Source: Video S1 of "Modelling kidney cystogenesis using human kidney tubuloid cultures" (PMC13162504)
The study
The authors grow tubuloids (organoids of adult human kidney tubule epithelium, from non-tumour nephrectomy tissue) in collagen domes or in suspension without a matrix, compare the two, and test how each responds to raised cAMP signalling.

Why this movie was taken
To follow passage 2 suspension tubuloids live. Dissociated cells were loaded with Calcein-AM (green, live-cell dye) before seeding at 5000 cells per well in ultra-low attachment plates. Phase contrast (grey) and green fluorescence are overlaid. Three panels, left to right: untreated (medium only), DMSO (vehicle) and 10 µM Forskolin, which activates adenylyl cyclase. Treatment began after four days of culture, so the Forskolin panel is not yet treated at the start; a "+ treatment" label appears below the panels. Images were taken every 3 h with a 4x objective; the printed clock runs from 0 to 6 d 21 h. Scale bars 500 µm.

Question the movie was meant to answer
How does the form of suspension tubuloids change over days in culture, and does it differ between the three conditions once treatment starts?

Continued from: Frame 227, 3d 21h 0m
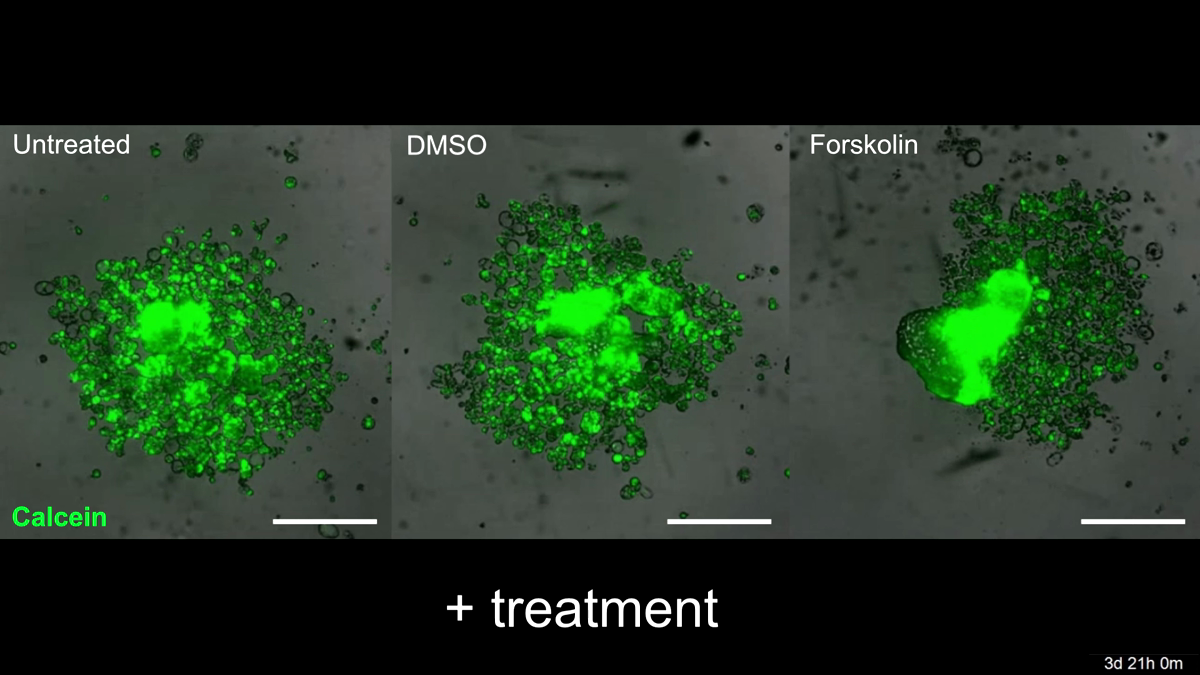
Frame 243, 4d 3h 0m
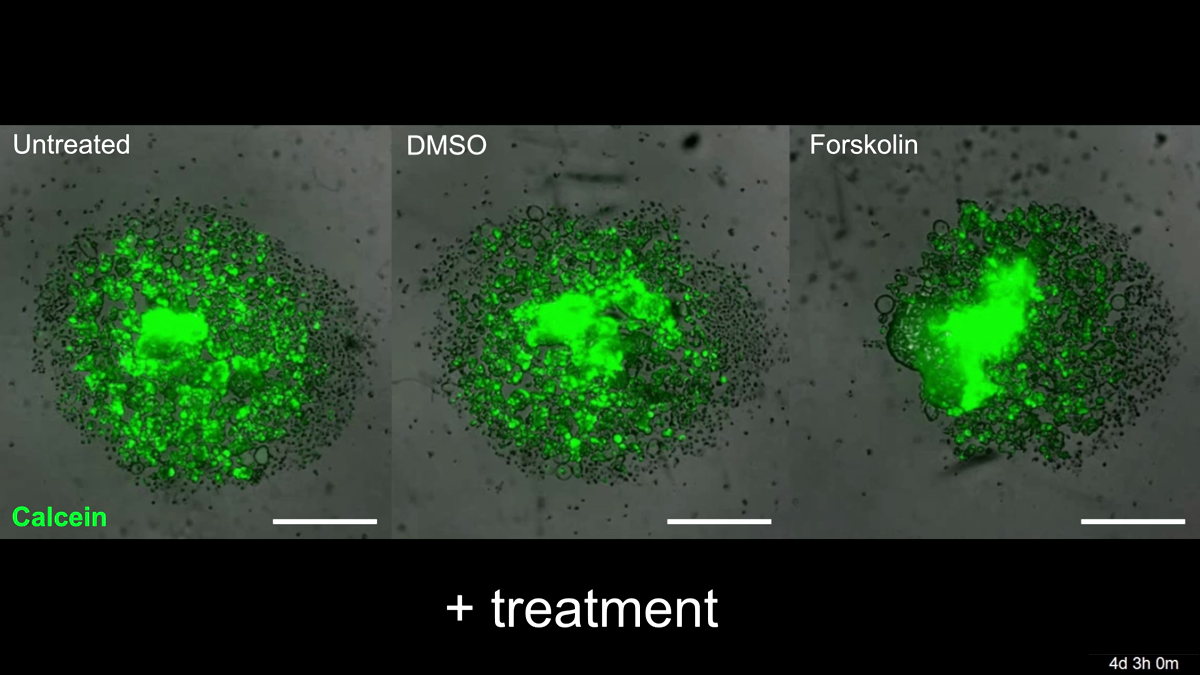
The aggregates are regathering after the disturbance, and a halo of small, calcein-poor particles now surrounds all three. The stray clusters have largely gone, and the DMSO calcein-bearing body draws in from about 1.5 to 1.4 mm, so the spreading was at least partly reversible. In DMSO, the handling had pushed core and satellite together, and the signal joining them is now broader, probably through firmer contact, though overlap in depth could look the same.

The halo cannot be specific to forskolin or DMSO, because the medium-only well has it too. Dead cells and debris stirred up by the addition have probably settled back, but rim clusters may also have shed dying cells: their rounded outlines become irregular and gaps open between them.

The Forskolin-well core broadens slightly and stays about 700 µm long, while the rounded free part of its calcein-poor lobe widens from roughly 310 to 390 µm within 6 h. Early cAMP-driven secretion could do this, but the aggregate is still settling, so further turning could equally expose more of the lobe. A clear, thin-walled body about 90 µm across appears beside it, but similar bodies occur in both controls.

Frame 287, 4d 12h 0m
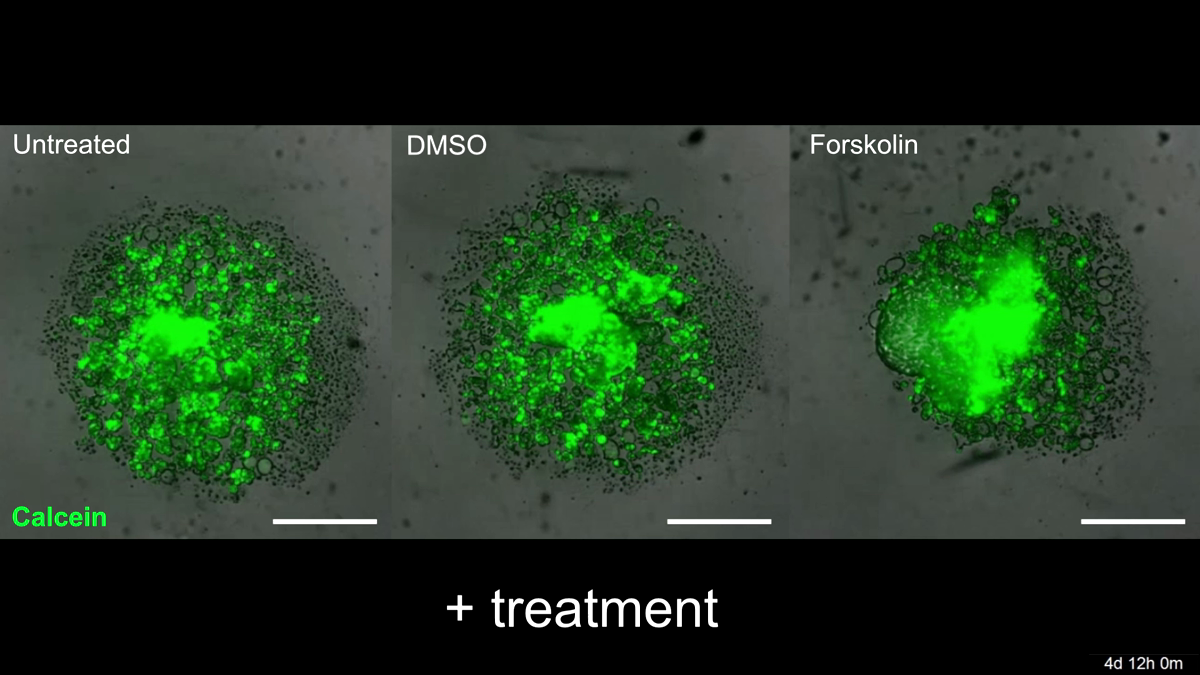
The Forskolin-well lobe is now probably inflating, the first change that clearly fits cAMP-driven secretion. Over 9 h its rounded, calcein-poor part grows at every time point, from roughly 390 to 510 µm across, and bulges further from the core, which stays about 700 µm long. If it is a sphere, its volume has about doubled. Its smooth outer edge holds while the pale specks across it spread out, as expected if fluid pushed into a closed lumen stretches an epithelial wall. In canine kidney cells grown in collagen, the same forskolin dose supports cyst growth through secretion and division (PMC3594167). Division alone seems less likely to enlarge this region selectively so fast, though continued turning could expose more of the lobe.

Neither control shows comparable swelling, but neither began with such a lobe, so this does not yet isolate forskolin's effect. Small thin-walled bodies still occur in all three wells, making them poor evidence for drug action.

The controls mainly rearrange: the DMSO core–satellite bridge thins, so that contact is again weak or partial. The particle halo persists in every well, with no clear forskolin-specific loss of cells.

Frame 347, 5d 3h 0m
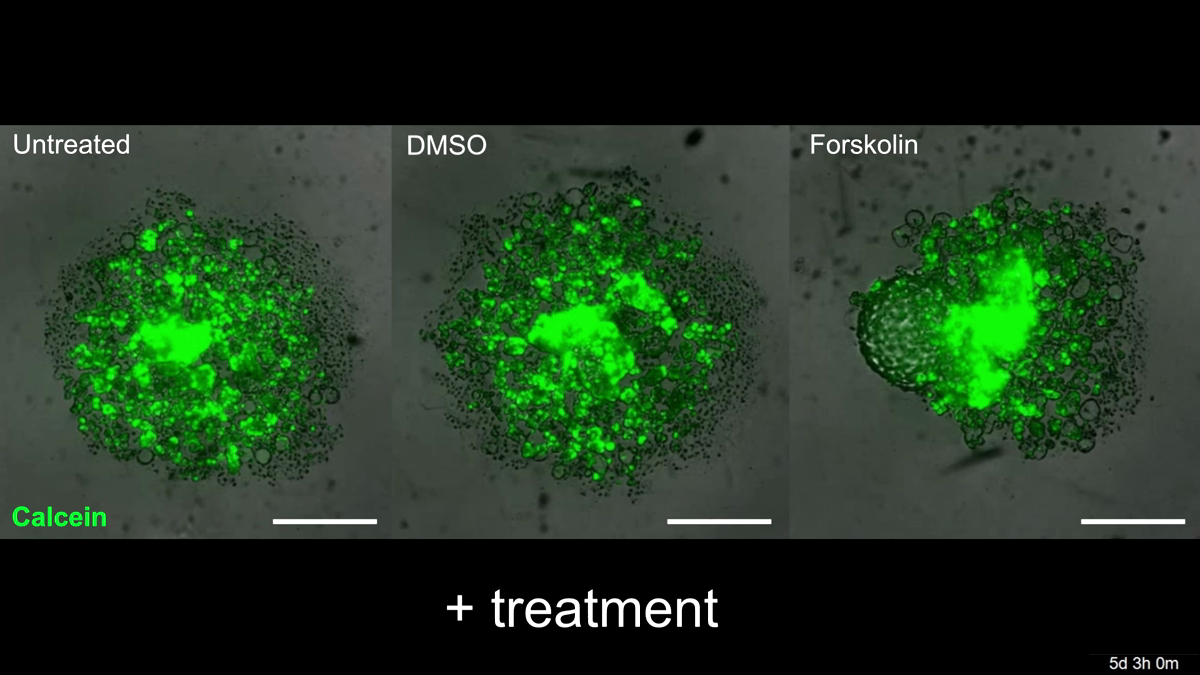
The Forskolin-well lobe probably keeps filling for another 9 h, then partly empties. Its free edge advances about 100 µm away from the core and it becomes a nearly spherical bulge, about 630 µm across by 4 d 21 h. At the next time point, 5 d 3 h, the edge has drawn back and the lobe measures about 580 µm, roughly a fifth less volume if spherical. Growth outward from one attached side, with an unbroken margin, strengthens the case for a sealed epithelial cyst under pressure. The small loss could be a leak through strained junctions, a shift toward reabsorption, or some tilting. The lobe surface now resolves into coarse pale specks inside a dark rim, probably wall cells, though a change of focus could also sharpen them.

The neighbouring core keeps its length, so general expansion does not explain the lobe. The controls form no such cyst: the DMSO core and satellite stay separate while their shapes shift. Clear, thin-walled bodies become prominent around the Forskolin-well rim, but both controls also have them, so they remain weak evidence for a drug effect.

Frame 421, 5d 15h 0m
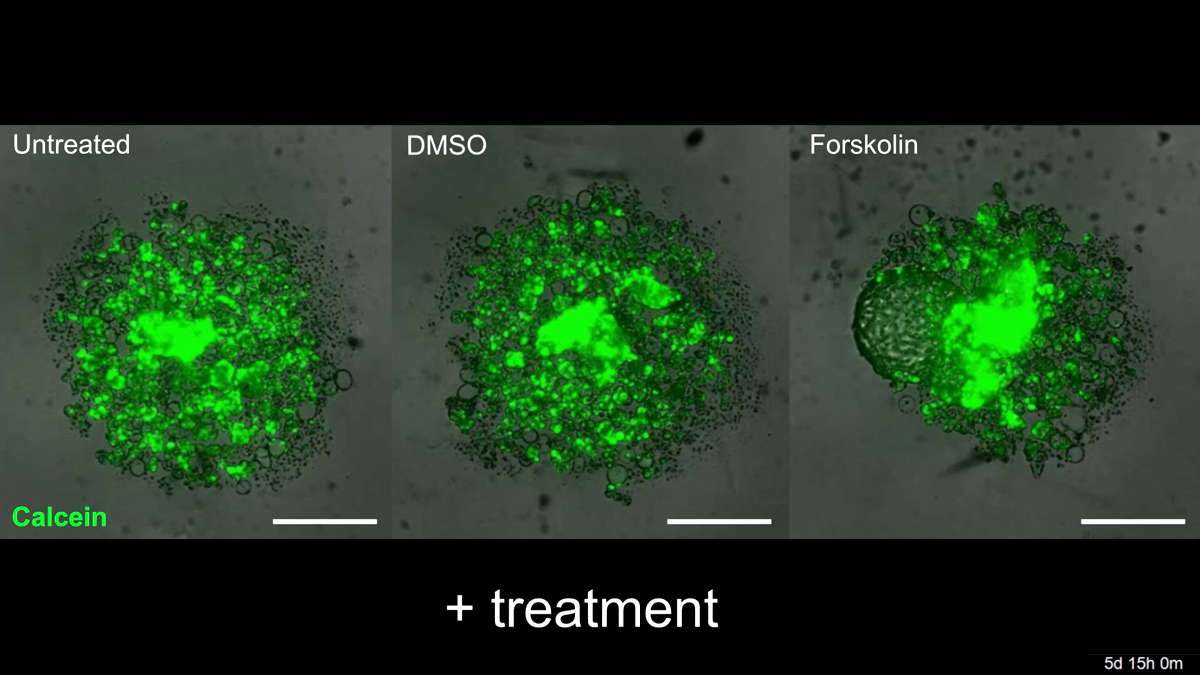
The Forskolin-well lobe now swells and shrinks by turns, as a cyst that fills, leaks and reseals would. It goes from about 580 to 655 µm across by 5 d 6 h, falls to 540 µm by 9 h, returns to nearly 640 µm by 12 h and is back at 580 µm by 5 d 15 h, its free edge moving out and back by roughly 50 µm each time. If the lobe is spherical, the largest fall loses over 40% of its volume within 3 h and the next step restores most of it. That is too quick for death or division, while the core keeps its length and the controls show no matching swings, so a change affecting all wells is unlikely. In Hydra spheroids, fluid filling stretches the tissue until it ruptures, deflates and refills (PMC8664257); similar brief openings are probable here. The rim stays unbroken in view, so no breach is seen, and tilting could exaggerate single steps.

The DMSO masses instead tighten. The core's loose lower fringe thins, then resolves into a compact wedge, while the satellite's trailing end shortens and the gap between them remains. Cells probably pull in on their own mass or leave its edge, though dye loss could hide some. Thin-walled bodies up to about 90 µm also appear at both control rims, so small vesicle-like structures do not require forskolin.

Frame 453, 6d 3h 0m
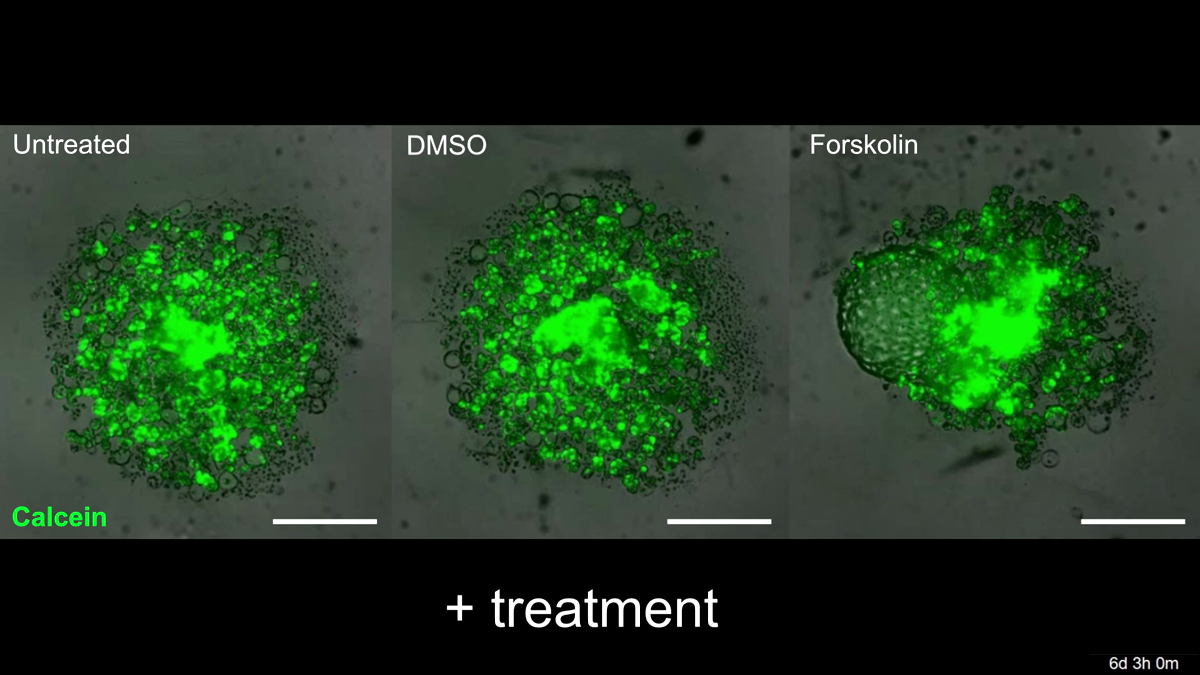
The Forskolin-well lobe keeps cycling, but this round ends larger than before. It swells from about 580 to 650 µm across by 5 d 18 h, slips to about 620 µm by 21 h, then reaches nearly 690 µm by 6 d 3 h, with its free edge about 80 µm beyond its starting position. The edge of the core facing it barely moves, so the lobe itself has enlarged, although the core also changes shape and some tilting could contribute. The wall remains unbroken and its cobbled pattern spreads across more of the face, consistent with fluid stretching an epithelium that may also be adding cells. The dip within this stretch is shallower than the earlier ones, so secretion probably outpaced leakage, or the wall has grown or yielded and now holds more before it leaks.

The controls keep a nearly constant size while their cores reshape, with no cyst on this scale. Clear, thin-walled bodies become more prominent at both rims, so small vesicle formation or swelling continues without forskolin. With one lobe that was already visible at the first treated time point, the contrast suggests a drug effect but cannot prove it.

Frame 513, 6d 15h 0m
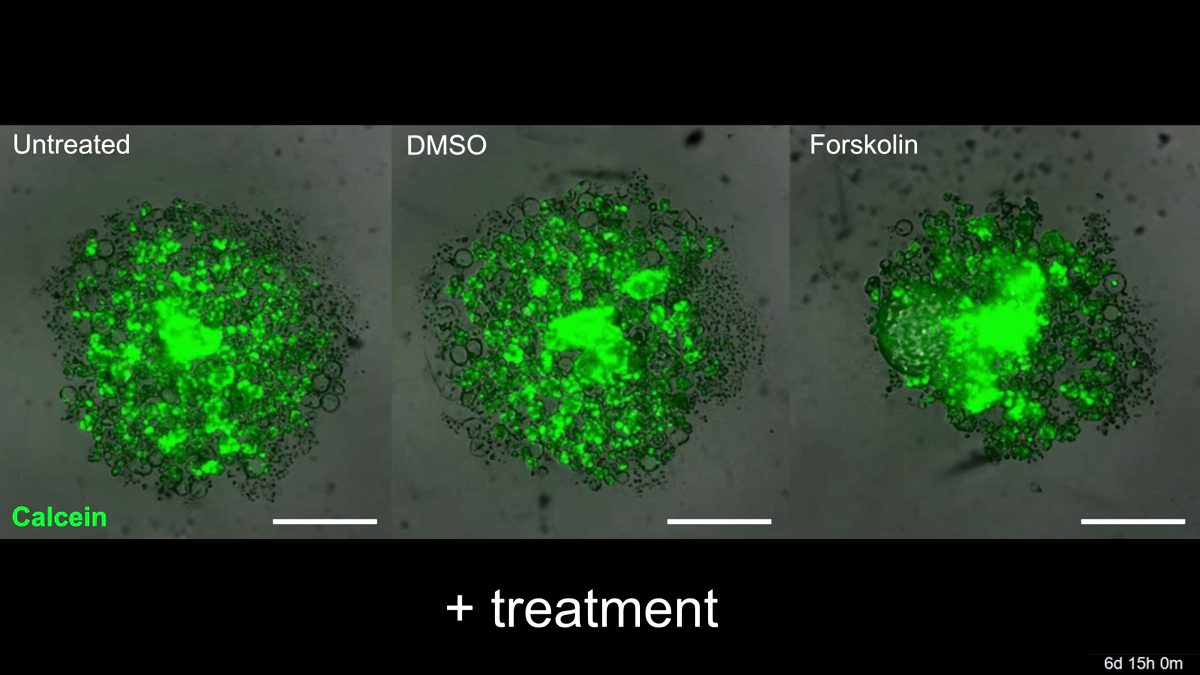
The Forskolin-well lobe has probably deflated more completely than in any earlier cycle. It drops from nearly 690 to about 580 µm across by 6 d 6 h, refills to about 620 µm by 9 h and 690 µm by 12 h, then shrinks to roughly 490 µm within 3 h as its free edge withdraws about 170 µm toward a core that hardly moves. If spherical, it has lost nearly two thirds of its volume. Cell death or slower division would not shrink it so fast; fluid escaping through a torn wall or failed junctions fits better. Both large falls in this stretch follow peaks near 690 µm, as expected if the wall gives way at a certain stretch, though images every 3 h cannot show the moment of failure. The wall's specks crowd together, as relaxing epithelium should, while the lobe stays rounded, so any breach was probably small or resealed. No breach is visible, however, and rim clusters now overlie the lobe's upper part, so some tilting or covering may exaggerate the loss.

The controls hold their size. The untreated core tightens slightly, and the DMSO core and satellite stay distinct, with no comparable collapse.

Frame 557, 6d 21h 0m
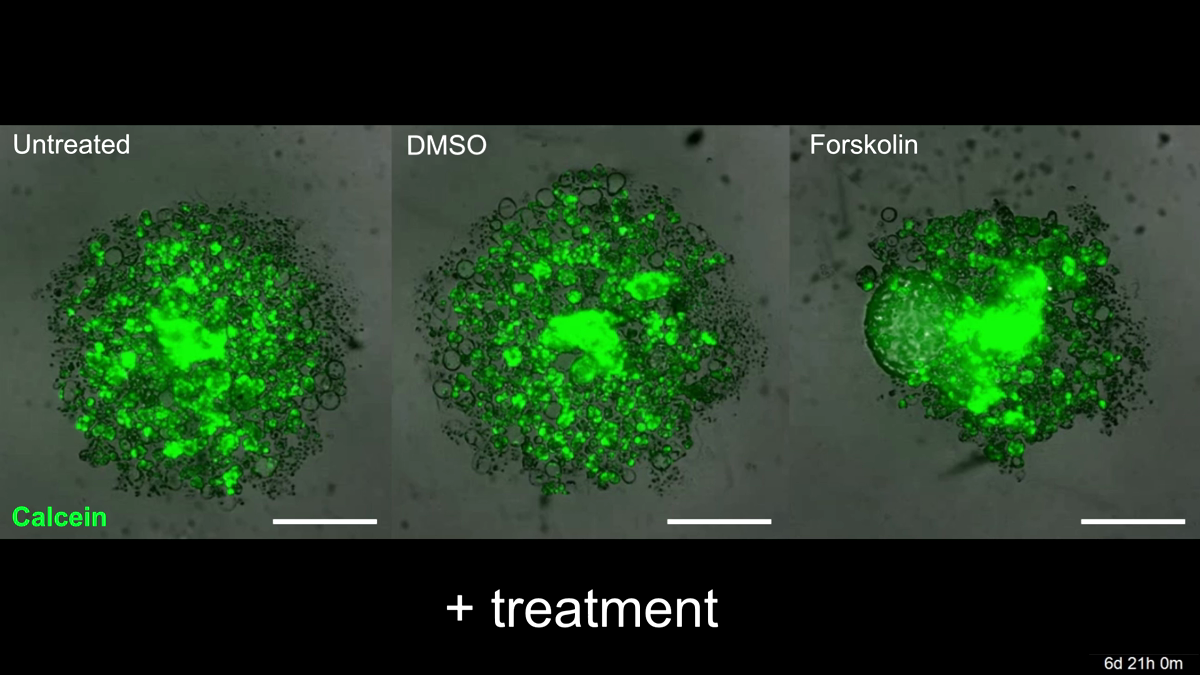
The Forskolin-well lobe is probably refilling, which supports deflation through a small breach that resealed rather than loss of the wall. Over two 3 h steps its free edge moves out about 50 µm while the core hardly shifts, and the lobe grows from roughly 490 to 580 µm across, still short of its peak near 690 µm. After a larger loss it refills more gradually than in the earlier cycles, which often recovered within a single step; a slower-sealing wound would fit, but this is one event. Its rim is unbroken and the pale specks spread apart again, as expected if secretion is re-stretching a living epithelium. Clusters also clear from its upper part, so uncovering or tilting may contribute.

In DMSO, the core curves around a rounded, calcein-retaining body about 150 µm across as a gap opens beside it, probably local separation of cohesive cells. Thin-walled bodies become more prominent at its upper rim, while the untreated aggregate keeps its size and its core reshapes slightly.

The movie ends with small vesicles in all wells but one large, fluctuating cyst. Forskolin plausibly drives its filling, but the lobe was already visible at the first treated time point and is a single case.

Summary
Dissociated tubule cells without matrix rebuild cohesive aggregates by adhering to one another. Over 0–15 h they compact, probably through cell contacts and actomyosin tension, into calcein-rich cores within looser rims. By 2 d 6 h the bodies enlarge, through division, spreading or both, and the first lumen candidates appear before any drug; until 3 d 18 h clusters join and part reversibly. Around treatment (3 d 21 h) all three aggregates are disrupted, then regather within a particle halo that probably includes dead cells.

Turning or shifting in the Forskolin well exposes a smooth, calcein-poor lobe. Its rounded part grows at every time point from about 390 µm at 4 d 3 h to 630 µm at 4 d 21 h, roughly fourfold in volume if spherical. From then on it alternately shrinks and refills, with lows near 580 (5 d 3 h), 540 (5 d 9 h), 580 (5 d 15 h), 620 (5 d 21 h) and 580 µm (6 d 6 h), and peaks rising to nearly 690 µm (6 d 3 h and 6 d 12 h). The deepest fall, to about 490 µm by 6 d 15 h, is followed by recovery to 580 µm by 6 d 21 h. A sealed epithelium secreting into a lumen, leaking under strain and resealing, would explain this. Small thin-walled bodies develop in every well; neither control forms a large cyst.

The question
The movie answers this partly. It shows clearly how form changes: loose sheet (0 d 0 h), compact cores with open rims (0 d 15 h), broad clustered bodies (3 d 18 h), then aggregates with many vesicle-like bodies (5 d 3 h and 6 d 21 h). After treatment, untreated and DMSO wells look alike, while only the Forskolin well has a large cyst-like lobe that fills and empties. That fits cAMP-driven fluid secretion, but one well per condition cannot establish it. The Forskolin well began with larger clumps, the lobe was visible at the first treated time point, and handling moved it. Small vesicles are seen in all three wells; they could not be counted reliably, so a modest drug effect on them is not excluded.

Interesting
1. The lobe goes through at least six falls in two days, usually one every 6–9 h, several losing a quarter to two thirds of its estimated volume between images. In Hydra spheroids, filling stretches the tissue until it ruptures and deflates, then the cycle repeats (PMC8664257); kidney cyst wall may likewise leak at a critical stretch (moderate confidence; 3 h sampling may miss cycles and tilting could exaggerate some). Imaging every few minutes in 3D with a dextran leak assay, with and without CFTR inhibition, would test this: weaker secretion should lengthen the cycle.

2. Only one structure inflates greatly. Matrix-free airway aggregates can become apical-out (PMC9089294), so most clusters here may secrete outward, while this lobe might derive from an incompletely dissociated, apical-in fragment. A cohesive clump with a dim cap on a bright base was present in this well at 0 h and its cap can be followed on the core until 18 h, but the imaging gap and the later turning break the link to the lobe (speculative). Staining for ZO-1, apical and basal markers, and CFTR, and comparing filtered single cells with retained fragments under forskolin, would test both ideas.

3. Cores remain strongly calcein-positive for nearly seven days, while the lobe and many vesicles are dim. Cell thickness, slower division or weaker dye efflux could explain this; dimness need not mean death (low confidence). Fresh calcein with a death dye, EdU labelling and transporter inhibitors would separate these causes.

